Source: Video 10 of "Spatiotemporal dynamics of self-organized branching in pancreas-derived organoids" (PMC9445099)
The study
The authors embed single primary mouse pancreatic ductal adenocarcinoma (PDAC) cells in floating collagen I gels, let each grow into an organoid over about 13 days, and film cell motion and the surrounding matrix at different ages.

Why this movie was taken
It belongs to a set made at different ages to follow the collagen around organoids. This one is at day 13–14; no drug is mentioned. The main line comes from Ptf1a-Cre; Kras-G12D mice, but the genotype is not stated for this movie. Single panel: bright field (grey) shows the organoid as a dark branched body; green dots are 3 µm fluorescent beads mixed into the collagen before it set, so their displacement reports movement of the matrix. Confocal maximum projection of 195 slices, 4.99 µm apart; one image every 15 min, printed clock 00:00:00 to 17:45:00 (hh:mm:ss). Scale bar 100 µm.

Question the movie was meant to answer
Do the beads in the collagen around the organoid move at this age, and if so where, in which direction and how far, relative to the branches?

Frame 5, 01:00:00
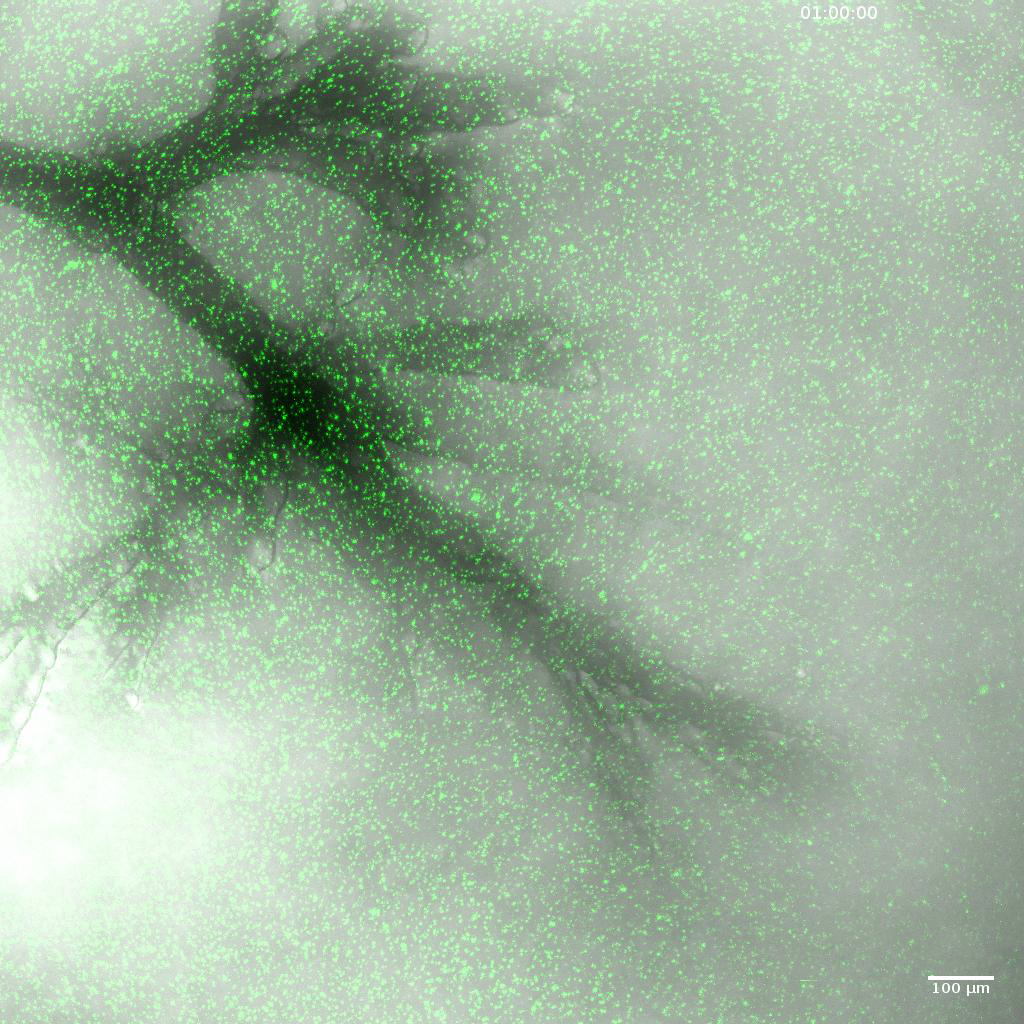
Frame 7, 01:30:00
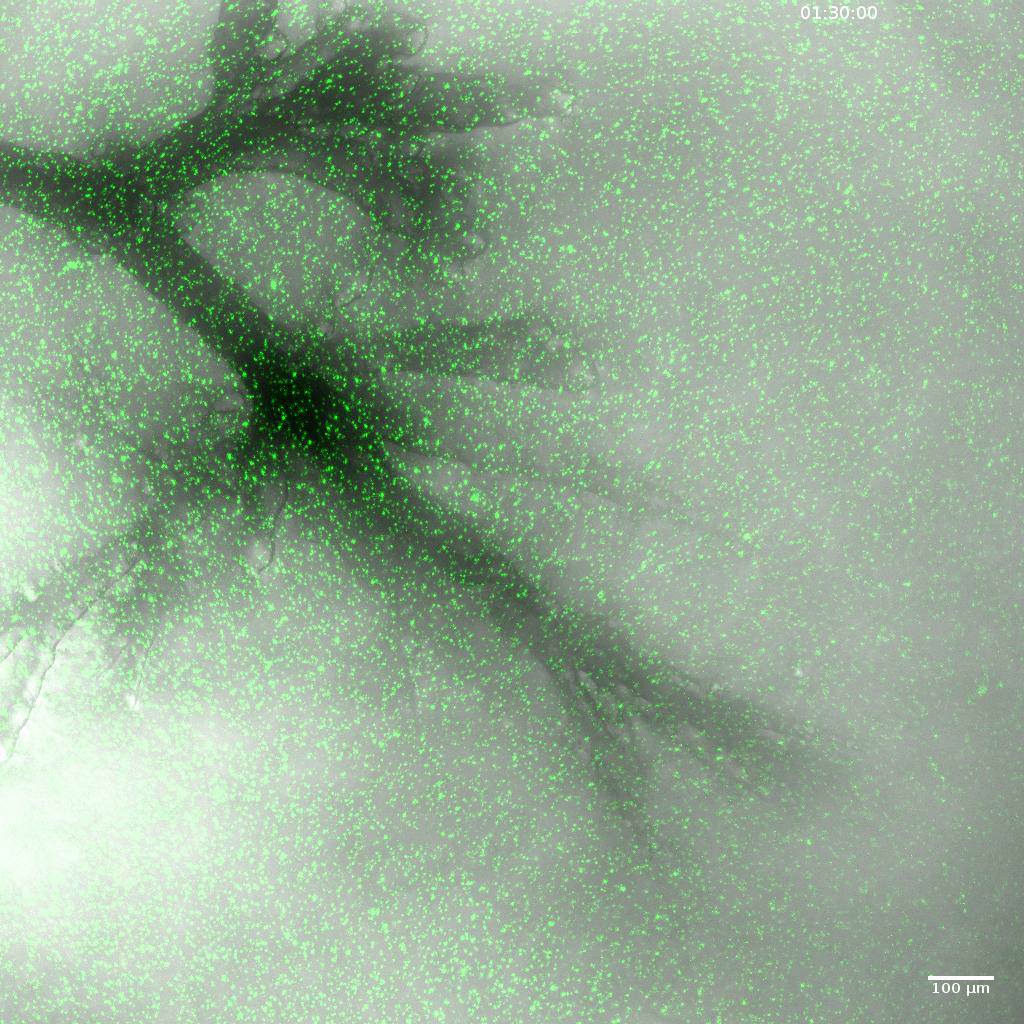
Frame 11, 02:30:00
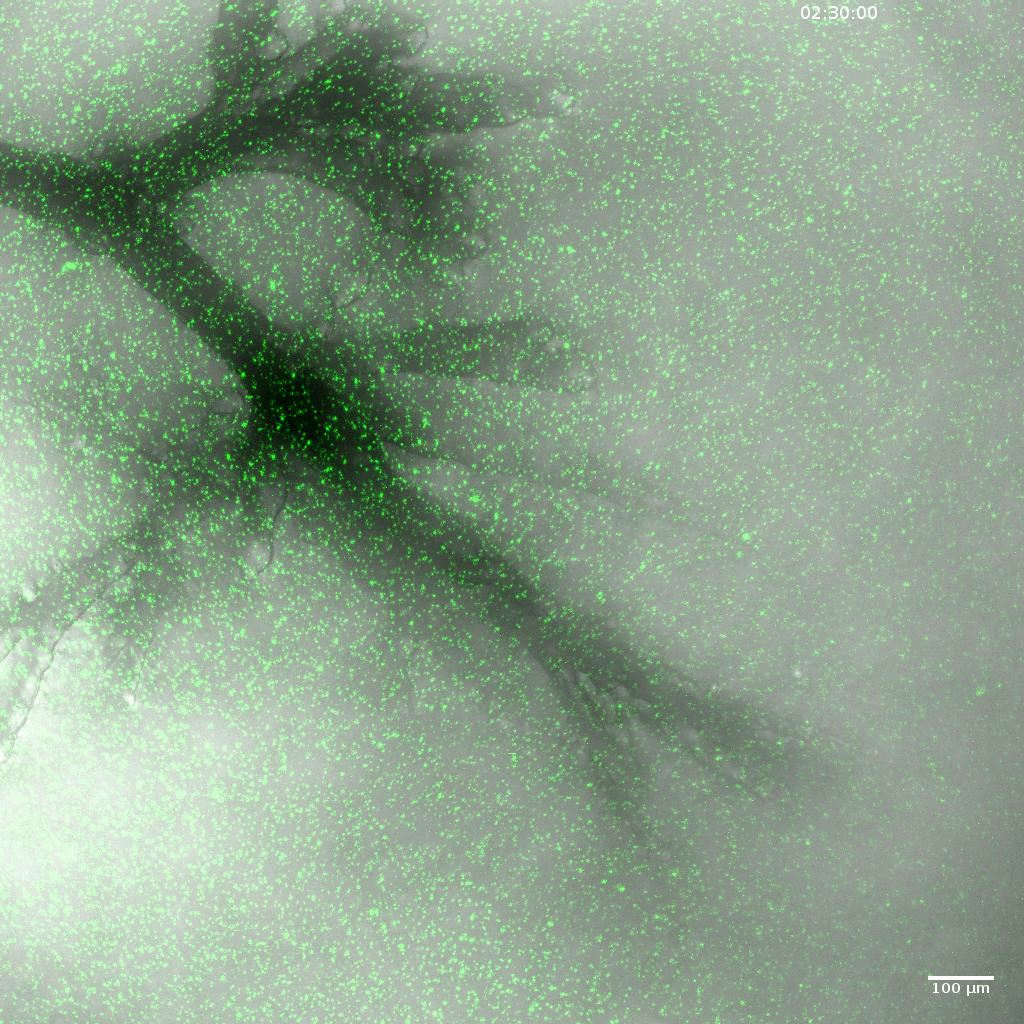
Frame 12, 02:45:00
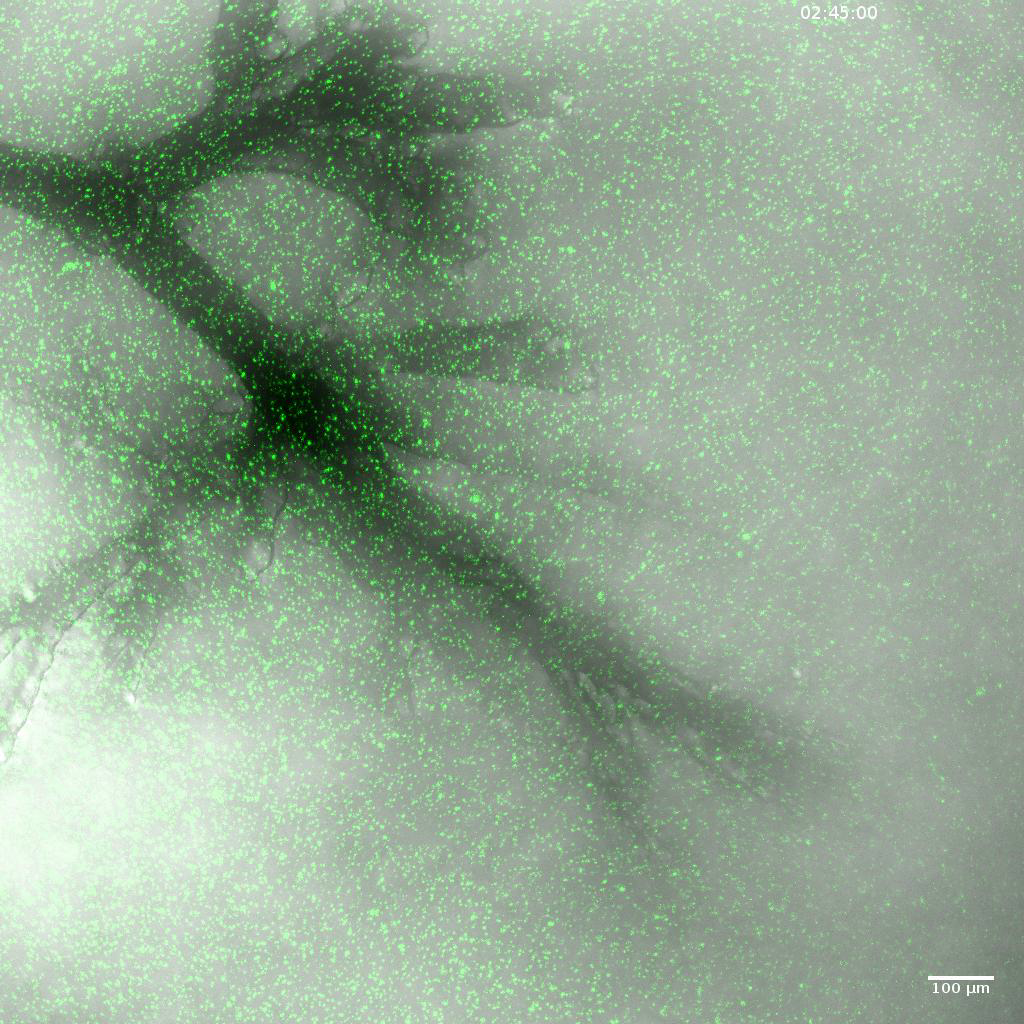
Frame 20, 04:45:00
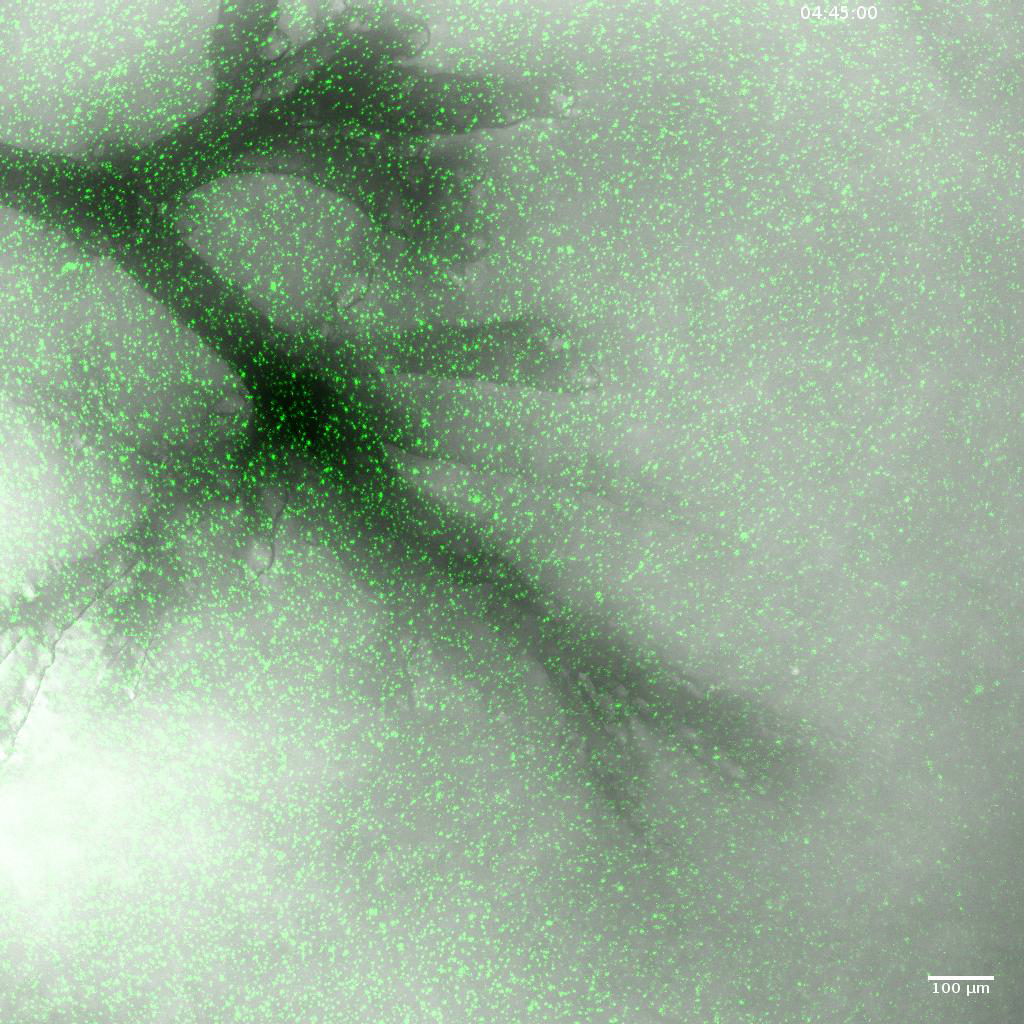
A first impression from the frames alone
A thin spur retracts steadily through the collagen while the thick arms hold. Seen in frames: the spur's tip draws back by about 40 µm relative to neighbouring beads at roughly 4 µm per hour over some 10 h, then can no longer be followed. Nearby beads do not follow it, so bulk contraction does not account for it. Inference: the spur's cells let go of the fibres, or slide back along a channel already cut in the matrix, and are reabsorbed, as in pruning of thin projections as an organoid matures. The near-constant speed suggests a motor-driven or cell-migration process rather than an elastic snap-back.

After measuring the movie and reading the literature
One thin tumour-organoid spike shrinks back through still collagen
In one 13-day-old pancreatic tumour organoid, one of two thin spikes on an arm draws back about 40 micrometres over some ten hours while the surrounding gel beads hardly move, a kind of retraction the authors already describe.

What could not be tested comes first. The movie is a projection through about a millimetre of gel, without membrane, nuclear or collagen label, so whether cells let go of fibres, move back into the arm or leave a track is not shown. The event is one of two thin spurs that could be followed, in one organoid.

At day 13 the branches of this pancreatic tumour organoid have stopped extending. On its lower-left arm one thin, bright-tipped spur draws back 42 µm between frames 5 and 43, 9.5 hours, relative to the beads around it. The value stays at 41 to 45 µm with eight different bead references. The motion is one unbroken streak, and the larger bead windows near its path shift by less than 8 µm. A synthetic patch moving like the tip is recovered by the same kind of tracking. Without relying on beads, the spur moves 29.5 µm while its neighbour moves 3.1 µm over frames 23-43. The line behind the tip is lost from the tip inward while its base stays.

Several measurements go against the first account. Speed is not constant; it rises from 2.7 to 5.1 µm/h, which removes the argument for a steady motor. In the first hour the spur, its neighbour and the arm edge all shift 12 to 22 µm relative to beads, so that part is settling, focus or depth, and it shows that beads and bright-field structures may lie in different layers. The arm holds only roughly: two of its features deviate by 5 to 9 µm, and the neighbouring spur creeps 15 µm by the end. After about frame 46 the tip dims and its fate is unknown.

The best reading, at about 65%, is withdrawal of a leftover invasive protrusion through collagen that does not follow it. An out-of-plane swing of this spur is the main rival, 20%.

The authors report this kind of event. They write that leading cells retract invasive protrusions as tips round up, mark branch retraction in Fig. 2a, and show in Movie S11 a retracting branch leaving a deformed path, about 33 µm in 17 hours by my estimate without drift correction. Fig. 2b plots a nearly stationary tip at this age; Fig. 3 shows no retracting spur. Mammary organoids show back-and-forth motion in which beads follow. What remains is a single speed measurement of a known behaviour, somewhat later than described.

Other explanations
(a) Depth or projection: the spur swings out of plane, or lies in a layer the beads do not report. For: 195-slice maximum projection; first-hour shift of all bright-field features against beads; fading after frame 46. Against: within bright field the spur moves 29.5 µm while its neighbour moves 3.1, and no bead window close to the path moves this far. A swing of this spur alone is not excluded. 20%.
(b) Loose or dead body sliding along a fibre. For: compact bright blob. Against: it stays at the end of a line that is lost with it. 7%.
(c) Death or fragmentation of the spur. For: final dimming; fragments beyond tips in S4. Against: smooth motion of an intact blob for 9.5 h. 8%.
(d) Stage drift or bulk gel contraction: explains the raw jump and, with settling or focus, frames 1-5; excluded as the cause of frames 5-43 by eight bead references.

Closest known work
Nearest: PMC9445099 (source, opened). Same: organoids, retraction of invasive protrusions, a retracting branch leaving a deformed collagen path. Left as new: only the speed of one thin spur relative to beads at day 13-14.
PMC8115695 (passages opened): mammary organoids with back-and-forth leading-cell motion and collagen cages. Differs: beads are pulled with the cells there and phase is elongation.
PMC12176653 (passages opened): branched PDAC organoids, spikey branches counted; no retraction kinetics in the passages found.
PMC4299504 (passages opened): node retraction in kidney; branch points, not tips.
PMC12366776, PMC10903482, PMC4401649: seen in search only, not opened.

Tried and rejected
Constant speed: rejected. First-hour shift as part of the retraction: rejected, because other bright-field features shift too. 'The neighbouring spur does not move': narrowed, it creeps 14.8 µm over frames 23-72. Linking single beads over 41 frames: no complete tracks near the spur, script stopped; replaced by windows. Small windows: outliers, kept only as a limit. Automatic total extent of the spur line: dominated by background beyond the tip, so only the position-by-position contrast is used. Empty track: not distinguishable, no evidence either way. Arm-body front: too diffuse.

